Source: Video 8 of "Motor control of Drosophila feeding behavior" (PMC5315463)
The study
The authors study how adult Drosophila move the proboscis, the feeding organ (parts: rostrum, haustellum and, at the tip, labella). They use Gal4 driver lines to activate or silence small sets of neurons in living flies and film the response to sugar.

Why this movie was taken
It is a silencing experiment. The line GMR26A01-Gal4, chosen from lines expressing in the subesophageal zone of the brain, drives shibire-ts, a temperature-sensitive dynamin that blocks synaptic transmission at 29°C (restrictive) but not at 22°C (permissive). An immobilised adult mounted on a glass coverslip is filmed from the side in ordinary colour video, with no fluorescent marker. A positive stimulus (200 mM sucrose) is applied to the anterior legs. Single view, with sections in sequence: 22°C, 29°C, then 22°C again; the temperature is printed at lower right. Played at 0.5x speed; recordings in the study were made at 25 or 50 frames/s. No clock or scale bar is visible in the two frames checked.

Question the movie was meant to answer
How does the proboscis respond to sucrose at each temperature, and does any part move differently between sections?

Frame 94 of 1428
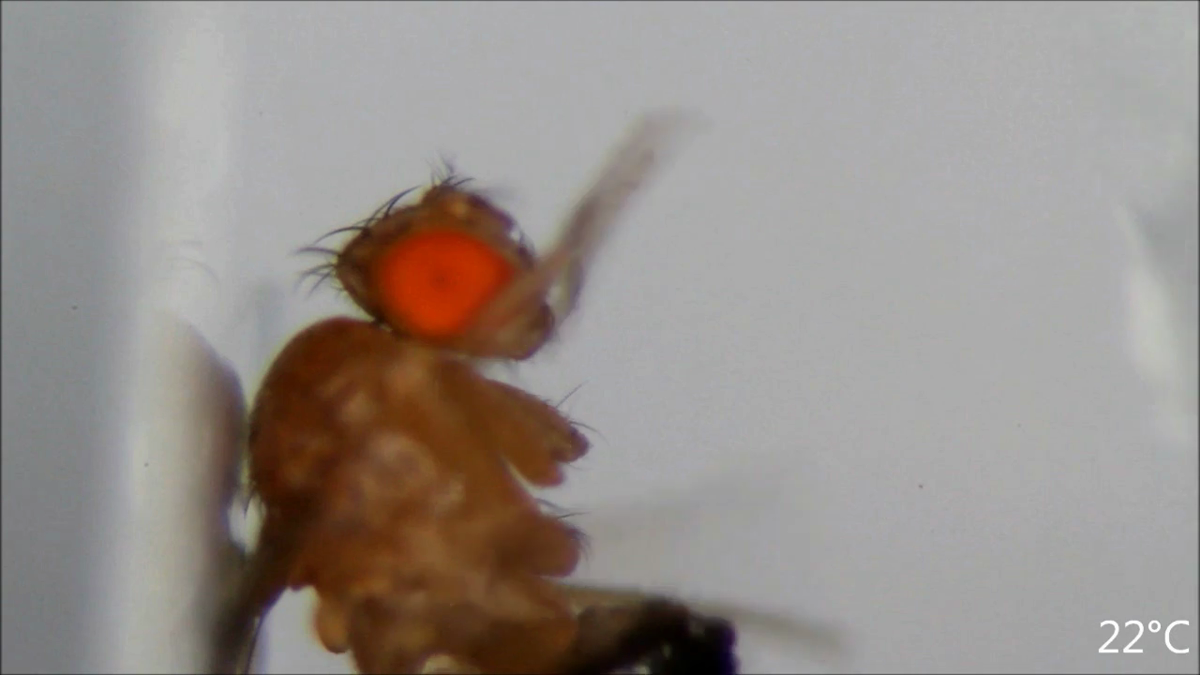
This system turns a taste into a movement. In other work, sugar-sensing neurons in the leg's taste bristles fall into two classes: one ends in the ventral nerve cord and slows walking, while the other sends its axon directly to the brain's taste centre and is the one most needed for feeding initiation [PMC4762887]. Motor neurons in the subesophageal zone drive the proboscis muscles: the rostrum swings out from the head, the haustellum unfolds at its joint, and the labella extend and spread on the food. Different motor neurons serve these steps [PMC7316511], so losing a few cells could remove one movement and spare the rest.

The experiment tests this in GMR26A01 neurons. At 29°C, shibire-ts dynamin fails, synaptic vesicles are not recycled, and these neurons soon stop transmitting; cooling should restore them. This 22°C section is therefore the fly's own baseline, with transmission expected to be intact.

For now the fly is at rest with its feeding organ stowed: the lower face ends in a smooth, rounded edge below the eye, with no rostrum, haustellum or labella projecting. The blurred limb crossing the face is probably a raised foreleg rather than the proboscis, since it extends upward past the head. Sugar contact with the legs is not visible, so the retracted posture says nothing yet about responsiveness.

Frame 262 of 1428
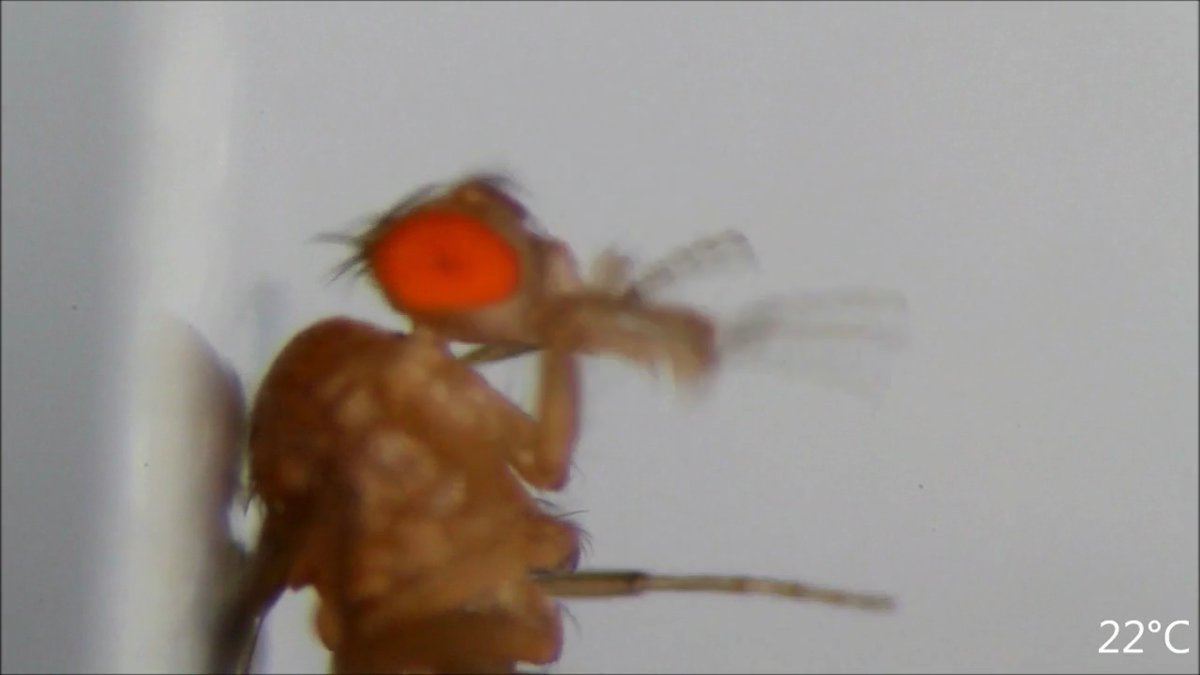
With transmission intact, the fly turns leg taste into a full proboscis extension, joint by joint. Its foreleg tarsi overlap the offered stimulus, presumably the sucrose, for about 25 movie frames while the proboscis only begins to bulge at the face. As the source is withdrawn, the rostrum swings out first with the haustellum still folded, and about six frames later the haustellum opens, carrying the labella well ahead of the head. The maxillary palp, which sits on the rostrum, moves out with it. The full reach comes about 40 frames after the tarsi met the source. Rostrum before haustellum is also the order in the wild-type fly of this study.

The proboscis stays out for the rest of the interval with no source in view, so sugar left on the tarsi, or lingering activity in the brain, probably keeps the motor neurons firing. It also beats: about six times the labella reach obliquely down as the head tips forward and the forelegs sweep up past the eye, then rise level as the head lifts and the legs come forward beneath. Head, legs and proboscis probably share a rhythm, although the legs may also push the haustellum up. The side view does not show whether the two labella part. This is the baseline for 29°C.

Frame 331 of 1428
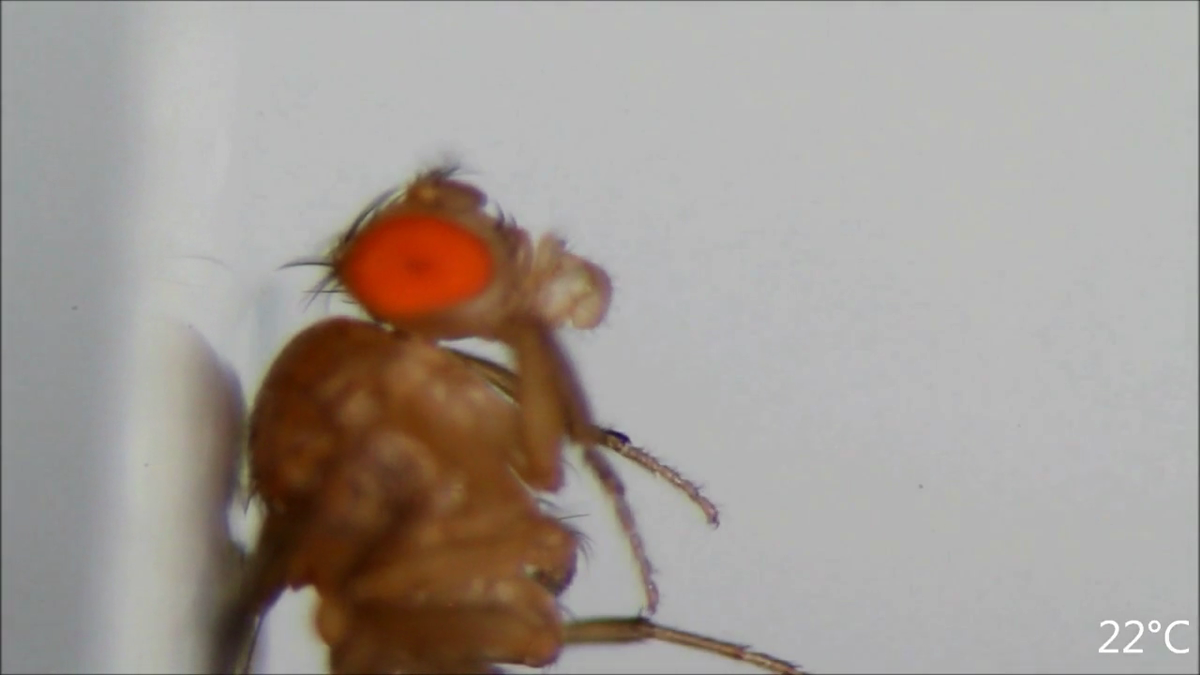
The fly beats its extended proboscis a few more times and then folds it back, although it does not fully stow it. At first it reaches down and forward twice more while the forelegs are swept up clear of it, rising level again as they come forward. The downward reach without legs beneath it strengthens the case that its own muscles hold the proboscis out.

Withdrawal starts just as the forelegs stop sweeping and settle, one bent beneath the rostrum. From then on the movement is smooth rather than sudden: over about 35 movie frames the labella come back from about 1.7 to 1.3 eye lengths from the eye's centre, as the haustellum folds and the palp-bearing rostrum swings in together. Legs and proboscis stopping together suggests that one motor bout is ending. The labella remain ahead of the face as a rounded lobe, unlike the smooth resting profile.

Probably the extensor drive has faded as the sugar signal waned, while retractor motor neurons or elastic recoil folded the joints. Incomplete stowing may reflect residual rostrum drive, or obstruction by the bent foreleg. With transmission intact, then, this fly can both extend and largely withdraw.

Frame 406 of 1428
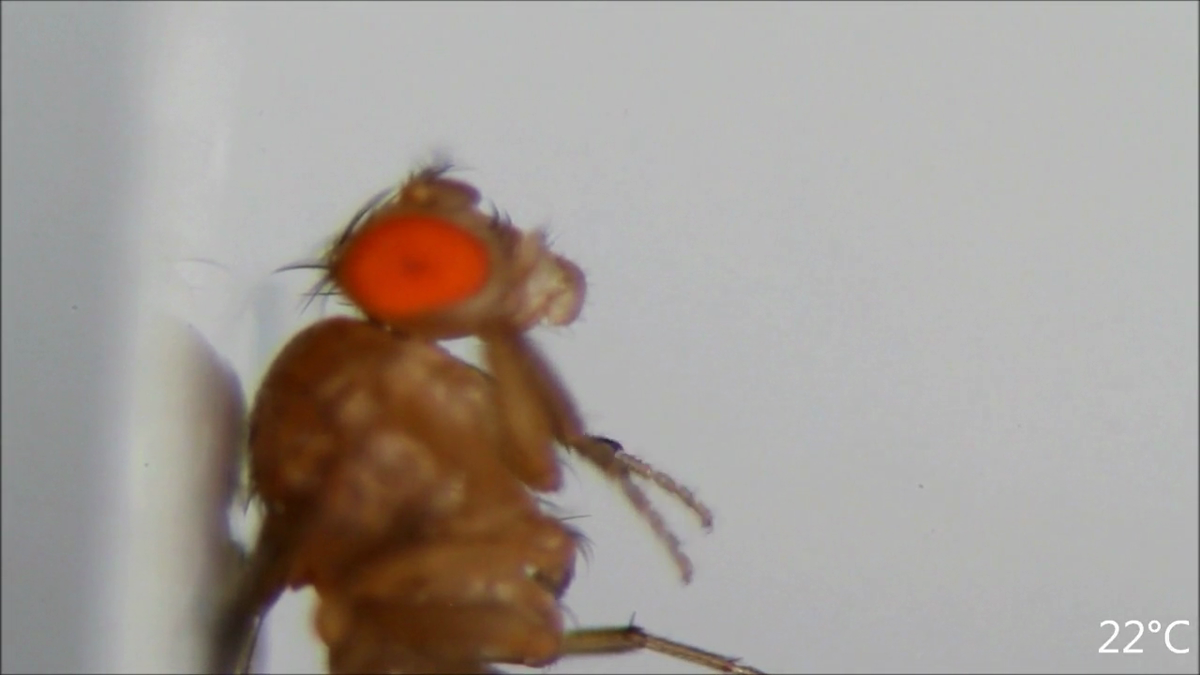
The fly carries its withdrawal a little further and then holds the proboscis still. Relative to the eye, the labella draw back toward the face, mostly in the first third of the interval, and barely move afterward. The maxillary palp moves back too; because it sits on the rostrum, the rostrum itself is probably swinging inward, after the earlier fold at the haustellum. A movement that slows to a plateau fits waning extensor drive or passive joint recoil, although weak retractor activity would look similar.

The labella still project as a lobe, so stowing remains incomplete. The foreleg's upper part also shifts back beneath the head, so it could have been partly blocking the rostrum, but residual muscle tone remains possible. The tarsi drift slowly toward each other, with no vigorous leg movement. With no stimulus visible and no new extension, the sugar-driven response appears over, completing one extension-withdrawal cycle at 22°C.

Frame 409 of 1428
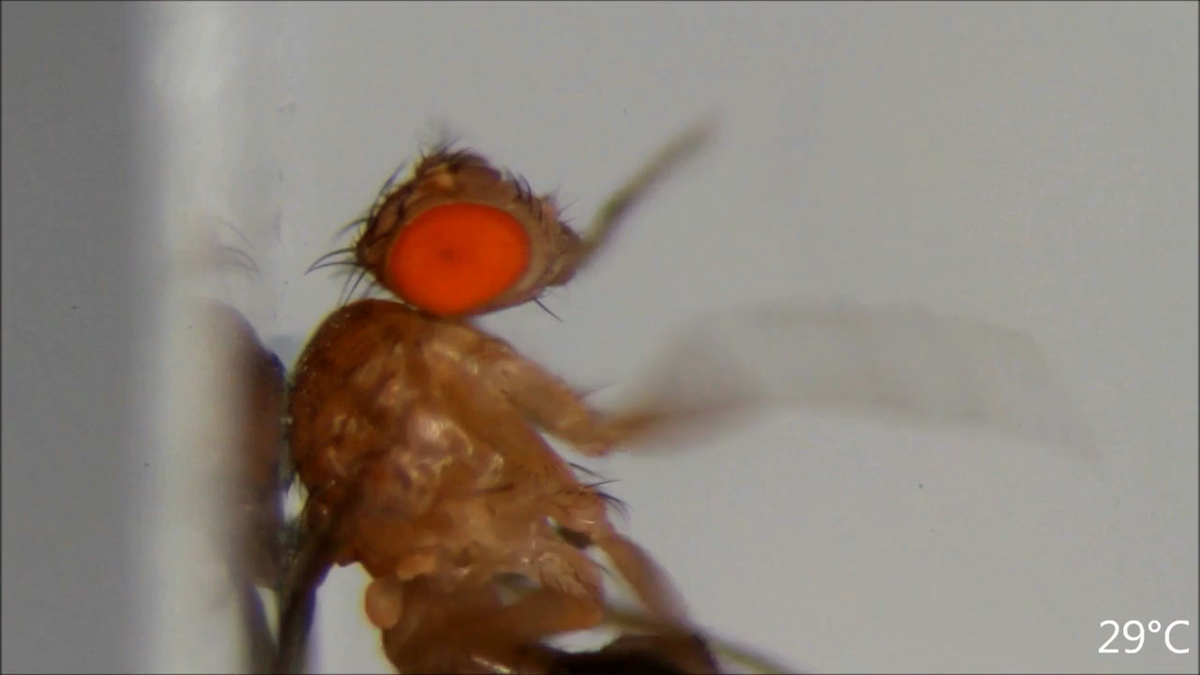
The movie cuts here to the 29°C section, so the fly's new pose and fully tucked proboscis are a fresh starting point, not a continued withdrawal. If the fly has been warm long enough, shibire-ts dynamin has failed and GMR26A01 neurons can no longer refill their synaptic vesicles, so their output should now be blocked.

The fly is still active: a foreleg in front of the thorax smears into a broad fan as it sweeps, and another limb, probably the other foreleg, projects up past the face. The block has therefore not caused general paralysis, and at least some leg motor circuits still work. The face has no projecting rostrum or labellar lobe, so silencing these neurons does not by itself release extension. Stowing may not need their output, though passive recoil could also hold the joints folded. No stimulus is visible, so the sugar response remains untested at this temperature.

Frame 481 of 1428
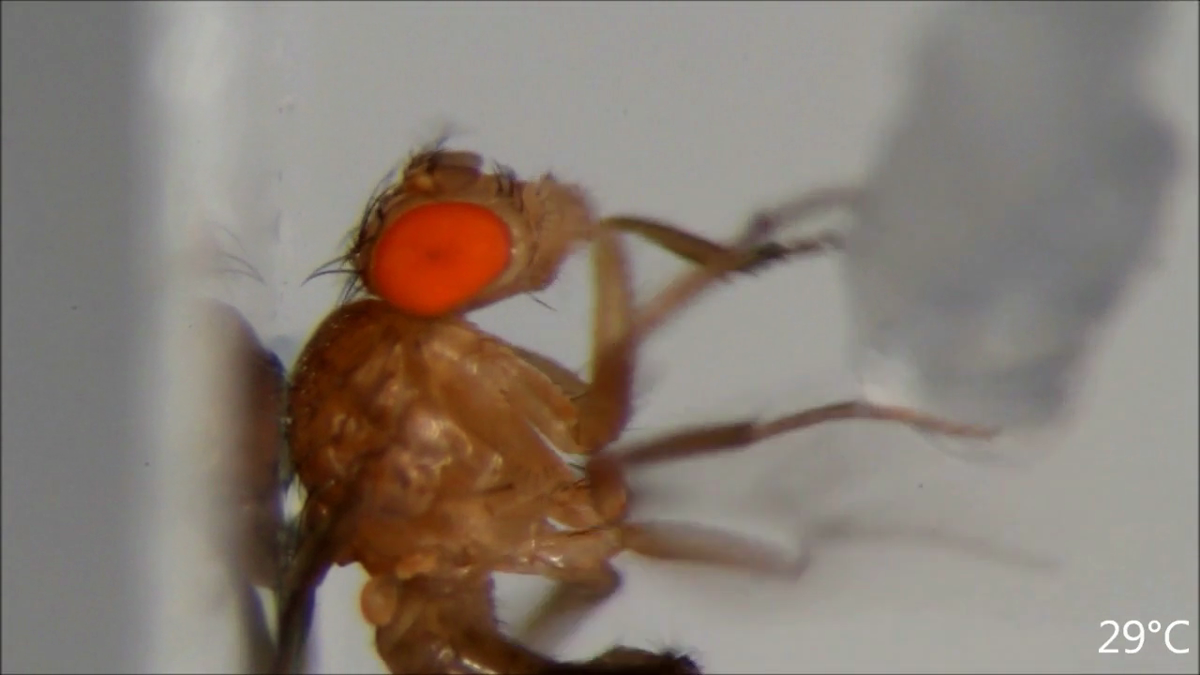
With GMR26A01 output presumably blocked, the fly still answers sugar: its legs find the source and, within about ten movie frames of contact, its rostrum begins to swing out. The forelegs first keep sweeping around the face. As the stimulus arrives, one foreleg extends until its tarsus reaches the edge, and within a few frames both forelegs overlap it. At least one lower limb, probably a midleg, also stretches forward to its lower edge. Leg motor circuits, from coxa to tarsus, are evidently working well.

The face at first ends in a small dark knob, the stowed proboscis. After contact this grows into a broader pale lobe, the rostrum beginning to emerge with the labella still tucked against it. The head also tilts gradually upward, by roughly ten degrees over the approach and contact; neck muscles may be responding to the stimulus, although the forelegs could be pushing it.

Taste drive therefore reaches the rostrum early and without these neurons' output. The haustellum has not opened, but contact is too recent to call that a failure: at 22°C it opened about 40 frames after the tarsi met the source.

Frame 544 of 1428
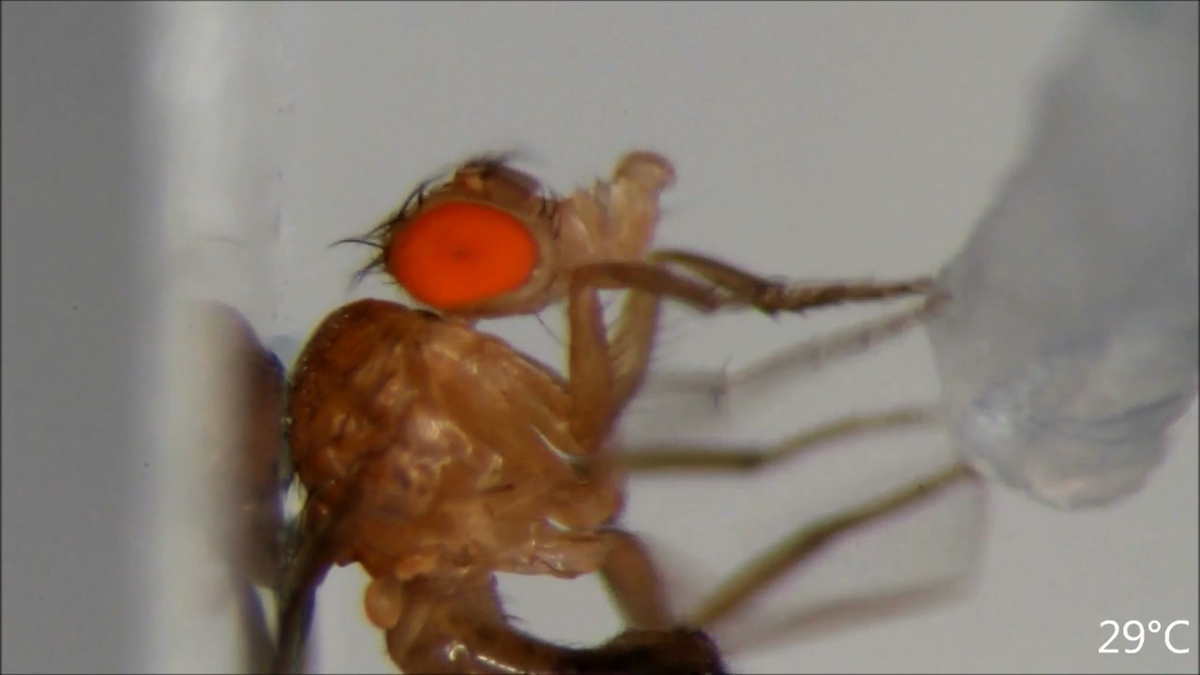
The silenced fly keeps driving its rostrum against the missing reach, so GMR26A01 output is not required for every part of the response. While the foreleg tarsi touch the source, the rostrum comes out and the labellar tip then swings up and away from the face three times, about 20 movie frames apart, settling back closer between swings without full stowing.

Taste drive therefore still reaches at least some proboscis motor neurons, and in a repeating pattern like the beats at 22°C. But each swing is directed upward, and the labella stop at about 1.5 to 1.6 eye lengths from the eye's centre instead of about 1.9. The haustellum stays doubled against the rostrum at a sharp angle, so the rostrum alone seems to carry the labella. In other work, silencing the single motor neuron type that extends the haustellum virtually abolishes this unfolding [PMC7316511], so a weak or missing haustellum extensor would fit. The swings coincide with the forelegs drawing back beneath the head, so pushing could contribute. Vigorous movements of the other legs argue against general weakness, while recovery on cooling remains to be tested.

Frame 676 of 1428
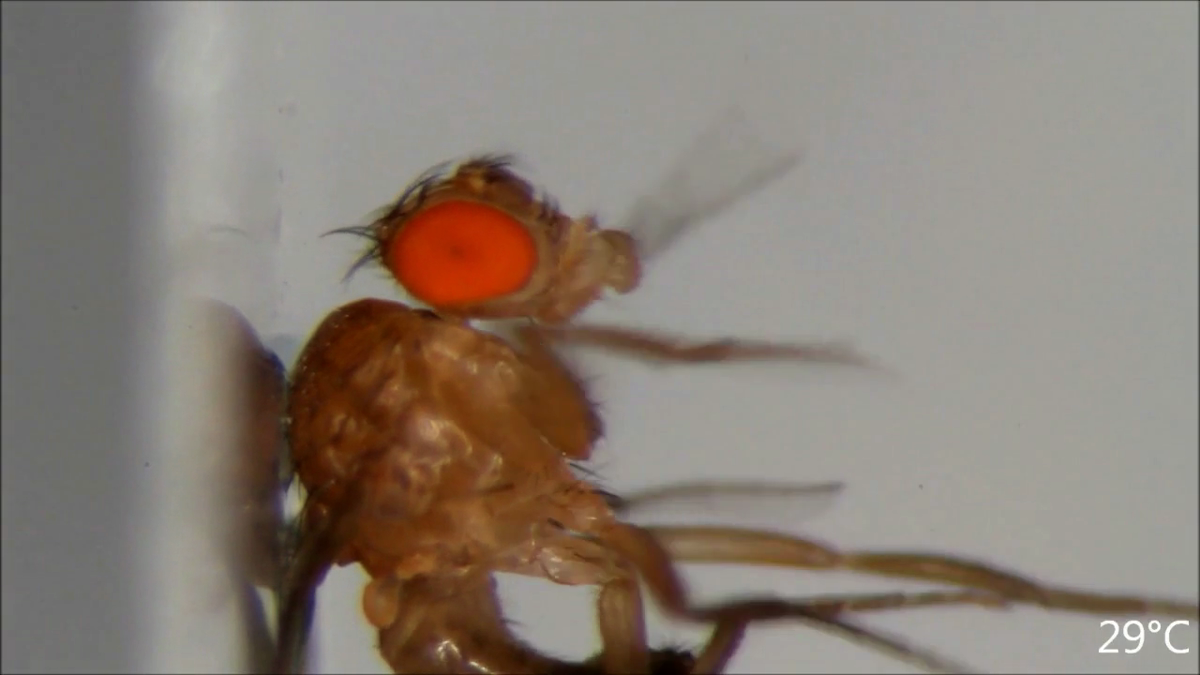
With GMR26A01 neurons presumably silenced, the fly keeps tasting sugar and keeps trying, but never completes the reach seen at 22°C. At least one foreleg tarsus stays at the source for about 120 movie frames more, and throughout the pale rostrum protrudes with the labella close to it, tipped upward. About six times the rostrum jerks further out, often with the head, and settles back; each time the haustellum stays bent sharply against it and never opens forward.

Too little time on sugar is now an unlikely explanation: contact has lasted about 190 frames, whereas at 22°C the full reach took about 40. Rostrum drive survives and even repeats, while haustellum extension is weak or missing, either because its motor neurons are silenced or because they have lost their input. The labella also stay raised while the forelegs are nearly still, so leg sweeps alone cannot explain the posture, although the bent forelegs could still obstruct a downward reach.

By the end the stimulus is gone and the proboscis has drawn in to a short lobe. Withdrawal therefore still works, by retractor activity or recoil, and again stops short of full stowing.

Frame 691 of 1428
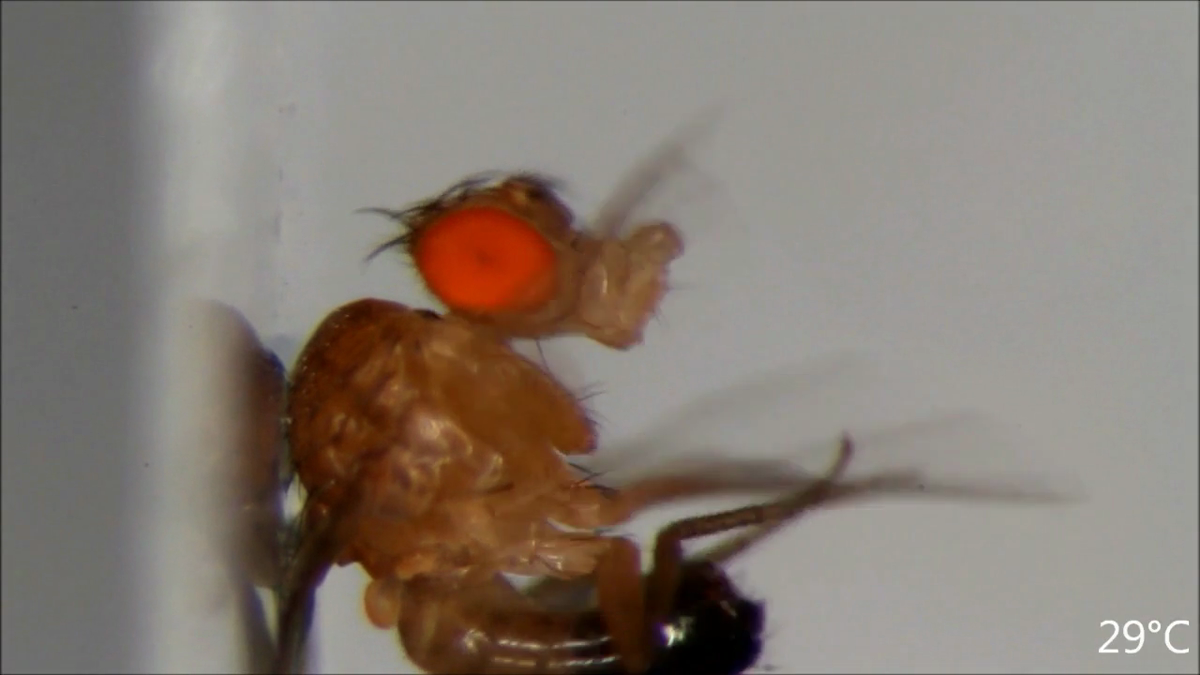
The silenced fly pushes its rostrum out again, while the haustellum stays folded. The proboscis is a short lobe at first, then swings out within about ten movie frames. The end pose is the clearest yet: the rostrum projects from the head to a sharp corner, probably the rostrum-haustellum joint, and the haustellum doubles back from it, leaving the labella tipped up near the face. At 22°C this joint opened and the labella reached far ahead.

The foreleg has by now cleared the space beneath the head, which weakens the earlier idea that bent legs block the reach. Most likely rostrum motor neurons are still driven, while haustellum extension is missing because GMR26A01 neurons are silent.

No stimulus is visible, so the trigger is uncertain. Just beforehand a foreleg tarsus sweeps across the proboscis tip, perhaps touching it or carrying sugar to its bristles. The head also tips forward and the abdomen curls in as the other legs thrash, so a broader struggle could contribute.

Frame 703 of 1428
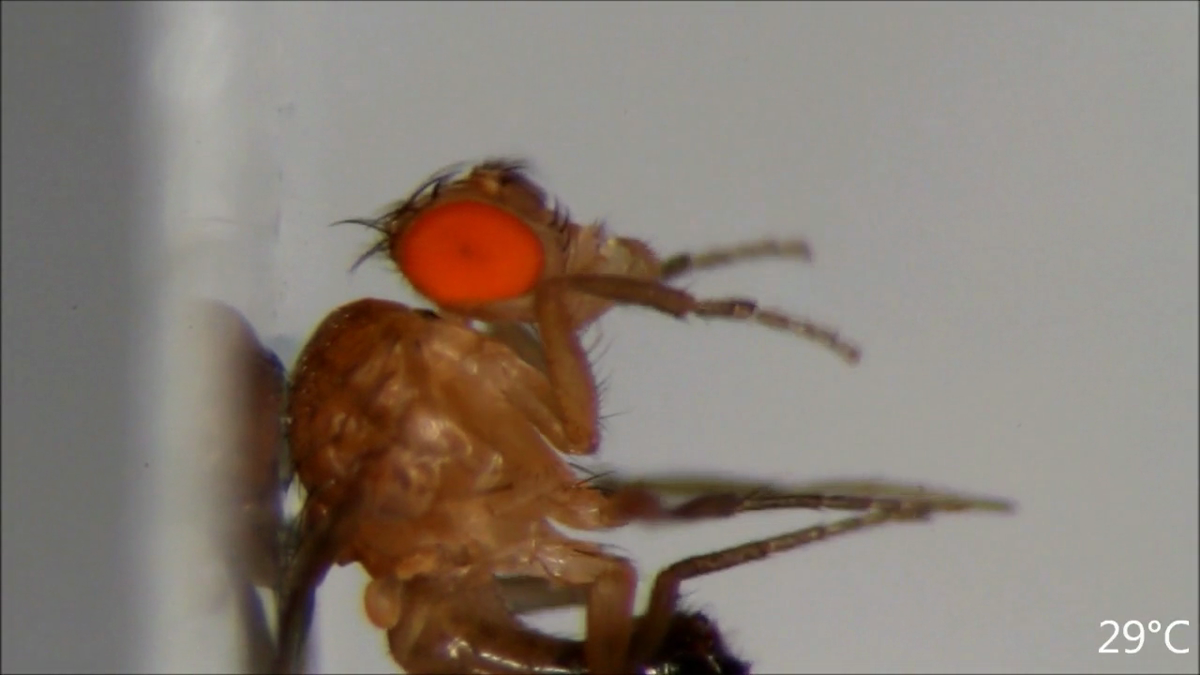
The silenced fly's burst of movement ends, and the rostrum eases back only partly, still without the haustellum opening. The legs, head and abdomen settle almost together: within about six movie frames the sweeping legs come to rest, the head shifts slightly back and up, and the curled abdomen drops. From then on only the foreleg tarsi drift, bending gently downward. Such a shared stop suggests that a body-wide motor bout has ended, which strengthens the idea that the latest rostrum swing was partly tied to struggling rather than to sugar alone.

The corner where rostrum probably meets haustellum draws modestly toward the head, while the labella stay ahead of the face as a blunt lobe. Fading rostrum drive or recoil could explain this, but a bent foreleg now lies across the proboscis and may be pushing or hiding it. With the fly quiet and no stimulus visible, continued folding adds little new evidence that haustellum extension is lost.

